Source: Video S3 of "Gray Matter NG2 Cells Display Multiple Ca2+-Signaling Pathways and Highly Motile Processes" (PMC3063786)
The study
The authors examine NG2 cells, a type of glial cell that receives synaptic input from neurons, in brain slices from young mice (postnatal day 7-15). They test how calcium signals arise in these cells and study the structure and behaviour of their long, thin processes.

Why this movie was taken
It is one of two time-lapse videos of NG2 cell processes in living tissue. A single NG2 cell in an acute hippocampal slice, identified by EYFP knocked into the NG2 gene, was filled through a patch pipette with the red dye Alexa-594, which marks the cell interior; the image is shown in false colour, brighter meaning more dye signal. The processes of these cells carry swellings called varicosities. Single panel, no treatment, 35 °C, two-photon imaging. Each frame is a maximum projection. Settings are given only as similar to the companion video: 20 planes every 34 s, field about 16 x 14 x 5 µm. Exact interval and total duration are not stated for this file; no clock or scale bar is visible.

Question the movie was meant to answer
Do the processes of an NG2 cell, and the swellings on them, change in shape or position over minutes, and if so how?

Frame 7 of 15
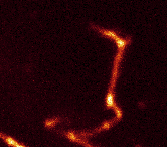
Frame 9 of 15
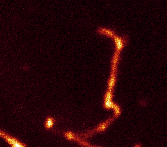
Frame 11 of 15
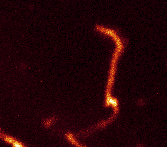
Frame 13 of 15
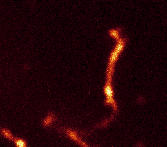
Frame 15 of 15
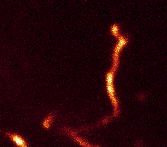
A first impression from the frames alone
Tip retraction is followed by a compact bolus that appears to travel back toward the soma and dock against the large varicosity without merging with it. Frames show the leading segment shortening with bulbs at the tip and bend (12), dye spreading into the shaft just proximal to the bend (13), one compact swelling brighter than the rest of the process (14), then no swelling there and a double-peaked body at the large varicosity (15). Relative to the bend and a faint separate structure, the lower peak in 15 lies close to the large varicosity's position in 13, so the upper peak is probably the arriving bolus. The apparent step grows from under 1 µm to about 2 µm. Inference: a retraction-driven hydraulic or contractile pulse. Two peaks that stay separate would suggest solid cargo (for example mitochondria) or a membrane constriction between them, not free fluid. Splitting of the large varicosity is the main alternative.

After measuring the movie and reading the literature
Shrinking glial tip coincides with shaft swelling
In one glial cell branch, both times the tip shortened the shaft behind it brightened with dye, but a second branch shortened without clear swelling, and the frames, apparently about three minutes apart, do not show the swelling travelling back and docking.

NG2 cells are glia with long, thin, varicose processes. One process here is filled with a soluble dye, so brightness is taken to report local cytosol. The first reader saw the tip retract, a compact bolus form behind the bend, travel towards the soma and dock against the large varicosity without merging.

The journey was not shown (0 of 1). A continuous track is needed and the file has none: panels of Fig. 10 matched to frames by eye imply about 185 s per frame. From frame 14 to 15 the distal shaft loses 847 units; bend and leading segment gain 705, the varicosity region 311, whichever window is used. More signal reappears towards the tip than towards the soma. Partial transfer remains possible. The varicosity was already shifting distally and had two peaks in frame 3, so reshaping or splitting is at least as good. Solid cargo and a membrane constriction are untested.

The shapes themselves are real: shortening from 2.97 to 1.72 µm between frames 11 and 12, a compact swelling 1.44 µm behind the bend in 14, and a two-peaked body in 15 whose dip exceeds noise.

What remains is an association between tip length and shaft fullness in this one process. Both of its retractions are followed by shaft swelling within one to three frames, and over 15 frames a shorter tip goes with a fuller shaft (rho -0.81), also after detrending or leaving out either episode. The total from tip to lower bend is steadier than chance.

Several results limit this. Only 9 of 14 steps agree in sign; the largest swelling and its collapse occur at almost constant length; single steps do not conserve the total. The first swelling moved towards the tip, not the soma. In Video S2 a second process shortened from 7.1 to 3.8 µm without a clear rise in fluorescence per length in the part measured; a third lengthened and thinned, but its total rose 37%. So swelling accompanies two of three retractions, both in one process.

Partial volume redistribution is my preferred account for this process (about 65%), not a general rule (about 20%). Cause and order are untested. The source paper already reports retraction and bidirectional varicosity movement without linking them; neuronal actin waves offer the nearest known coupling. The new part is small. Fast imaging of several retracting processes with volume and membrane labels would decide it.

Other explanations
1. A discrete bolus travels about 2.2 µm and docks (0 of 1 shown). Test needed: continuous track between frames 14 and 15; cannot be run on this file. Bookkeeping came out against whole transfer. For: new peak at 3.64 µm, varicosity region +311. Whole transfer about 10%; partial about 35%.

2. Large varicosity splits or stretches while the bolus fades. For: excess-weighted centroid already drifting distally, 5.57, 4.81, 4.57, 4.26 µm in frames 12-15; double peak also in frame 3. Against: pure splitting does not explain +311. Main component about 50%.

3. Solid cargo such as a mitochondrion. Test needed: organelle label; none. A soluble dye is excluded from organelles, so bright signal needs extra cytosol (established knowledge); widening by cargo not excluded. About 5-10%.

4. Membrane constriction separating two bodies. Test needed: membrane label; none. About 10%.

5. Focus, tilt, bleaching or display scaling. For: base falls from about 1480 to 900 at frames 9-10, the bottom-left process more than doubles over the movie, so other parts do change with time or depth. Against: neither follows shaft F or length significantly; total from tip to lower bend varies 5.4%. About 15% for the main pattern.

6. Independent fluctuation of tip and shaft coinciding twice. For: 9 of 14 steps agree, Video S2 counterexample. About 20%.

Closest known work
Nearest: PMC3063786 (source, opened): same movie; reports retraction and bidirectional varicosity movement as separate phenomena. Left as new: only the frame-level link between tip length and shaft fluorescence, in one process.

PMC4805541 (opened, passages): neuronal actin waves widen neurites, seen with a cytoplasmic volume marker, moving from soma to tip. Same: moving volume increase in a thin process. Differs: neurons, microtubule-dependent, direction.

PMC5741660 (opened, passages): an actin wave nearing the tip coincides with growth-cone retraction, then enlargement. Same: tip retraction coupled to a moving swelling. Differs: neuronal growth cones, 15-20 µm, wave comes from the base.

PMC8960877 (opened, passages): filopodia retract, buckle and twist; no travelling dye-filled varicosity in the passages read.

PMC7842944 (opened, passages): varicose, dynamic extensions of fish pituitary cells; no retraction-linked volume transfer in the passages read.

PMC4072963 (opened, passages): NG2 review citing the source for calcium; nothing on moving varicosities found.

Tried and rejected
- Whole-bolus transfer to the varicosity: rejected by segment sums in nine windows.
- Double peak in frame 15 as noise: rejected.
- Splicing, clipping, background change: rejected.
- The 34 s interval: doubtful after matching Fig. 10 panels by eye.
- Strict step-by-step coupling: not supported. Same-step rho -0.42, p 0.14; next-step -0.68, p 0.01 on 13 pairs; sign agreement 9 of 14.
- Strict conservation: not supported in single steps or in Video S2's elongation, +37%, where the tip also crosses another process.
- Repeat in Video S2's retracting lower process: negative in the part measured.
- Shaft signal as a frame-wide brightness effect: not supported by three other structures, though the tests are weak at n = 15.
- Literature: ten searches of titles and abstracts found no retraction-linked varicosity transfer in NG2 cells.

